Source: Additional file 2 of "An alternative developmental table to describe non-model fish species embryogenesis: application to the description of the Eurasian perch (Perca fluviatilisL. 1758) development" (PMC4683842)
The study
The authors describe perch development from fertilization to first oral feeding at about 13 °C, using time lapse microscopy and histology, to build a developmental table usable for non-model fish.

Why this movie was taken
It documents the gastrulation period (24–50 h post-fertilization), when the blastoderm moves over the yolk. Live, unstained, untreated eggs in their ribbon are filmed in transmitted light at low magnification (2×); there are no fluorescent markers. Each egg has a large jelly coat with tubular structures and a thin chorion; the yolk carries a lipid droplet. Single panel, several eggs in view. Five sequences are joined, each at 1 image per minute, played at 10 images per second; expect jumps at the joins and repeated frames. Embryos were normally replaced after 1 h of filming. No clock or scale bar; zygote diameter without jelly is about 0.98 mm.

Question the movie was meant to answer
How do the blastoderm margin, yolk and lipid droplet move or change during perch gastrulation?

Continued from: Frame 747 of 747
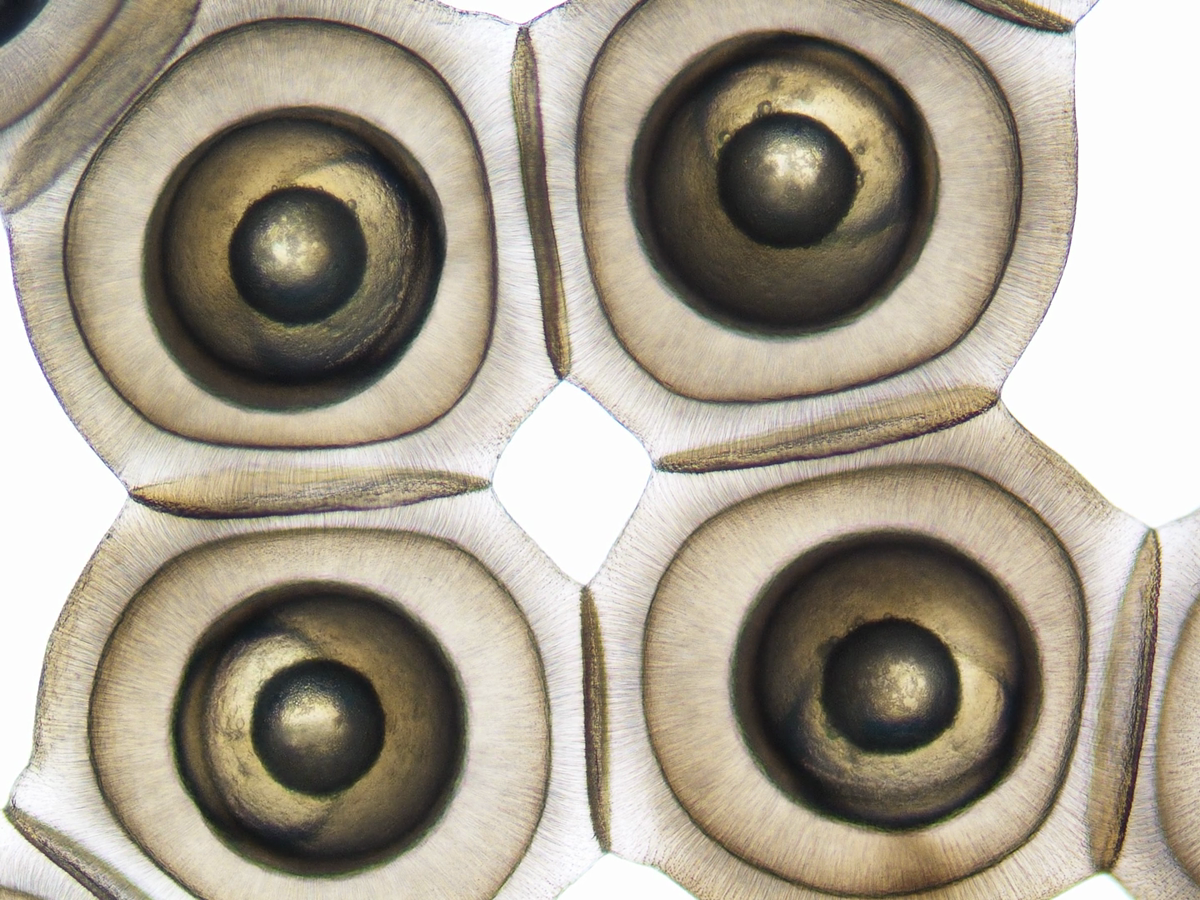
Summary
Four perch embryos spread a thick cap of cells over their yolk by epiboly. At least two of every twelve file frames are repeats, so the movie holds about 10.4 h of filming, in four sequences of about 2 h and a last one of about 2.3 h. The joins lie near frames 147, 293, 439 and 585; the embryos jump visibly forward at 293 (probably one to two hours) and 585 (probably half to one hour). In the first sequence the yolk domes into the cap, which thins, probably by radial intercalation. A thin granular front already runs ahead of the thick cell mass, sharp in one embryo by frame 145. By frames 241–293 (3.3–4.1 h filmed) a curved boundary marks a thickened marginal zone, and from 293 to 437 the margin deepens into notches while uncovered yolk bulges beyond it. In frames 387–437 the lipid droplets of three embryos slide toward the cap, and the fourth follows near frame 460. From 439 to 583 (6.1–8.1 h) the front nears the yolk pole ahead of the thicker rim. By frame 747 the notches have closed and grown shallow, and the rim is near the pole. In zebrafish, yolk syncytial actomyosin contributes to this movement [PMC8585776]; here no force is visible.

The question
The movie answers much of this. The marginal steps move from about 100° to about 25° from the yolk pole along the outline (the last value from two embryos), and they accelerate: roughly 2° per hour at first, 6–7° per hour in the third and fourth sequences, about 13° per hour in the last. These are outline measurements, excluding the gaps. The yolk first bulges into the cap (1–291), then bulges beyond the tightening margin (strongest about 439–535), then rounds off as it is enclosed. Each droplet first shifts little, mostly away from the cap, makes one brief slide of about a fifth of the embryo's diameter toward it (387–465), then drifts slowly back toward the yolk pole by about 5–8% (439–747). The margin and front do not swing with the slides, so they are movements through the yolk; the slow drift could still include tilting. Yolk plug closure, internalization and a shield are not shown. The movie's uncertain identity matters little, because epiboly itself is visible.

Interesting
1. The droplets slide at separate times, except for a nearly simultaneous pair, each mostly within 5–10 minutes, while the margins hardly move. Each droplet may lose a local attachment and rise. I am confident of sliding over tilting, but unsure of the cause. Side-view imaging would show whether they rise; cytoskeletal drugs would test attachment.

2. A thin edge precedes a thicker rim almost throughout. Enveloping layer or yolk syncytial layer may lead the deep cells, as in zebrafish. A third, curved boundary nearer the cap stops advancing after about frame 439; it may be the rear border of a marginal belt or the far-side rim. I am confident of the two fronts, but not of identities. Membrane and nuclear labels, or staged histology, would identify them and show whether cells internalize.

3. Notches form at the margin as yolk bulges out, then slide to the pole and grow shallow late (585–747) while the margin speeds up. They may reflect tissue thickness, or marginal tension indenting the yolk. I am confident of the shape change and acceleration but only guessing at tension. Phalloidin and phosphomyosin staining, with laser cuts at the margin, would test it.

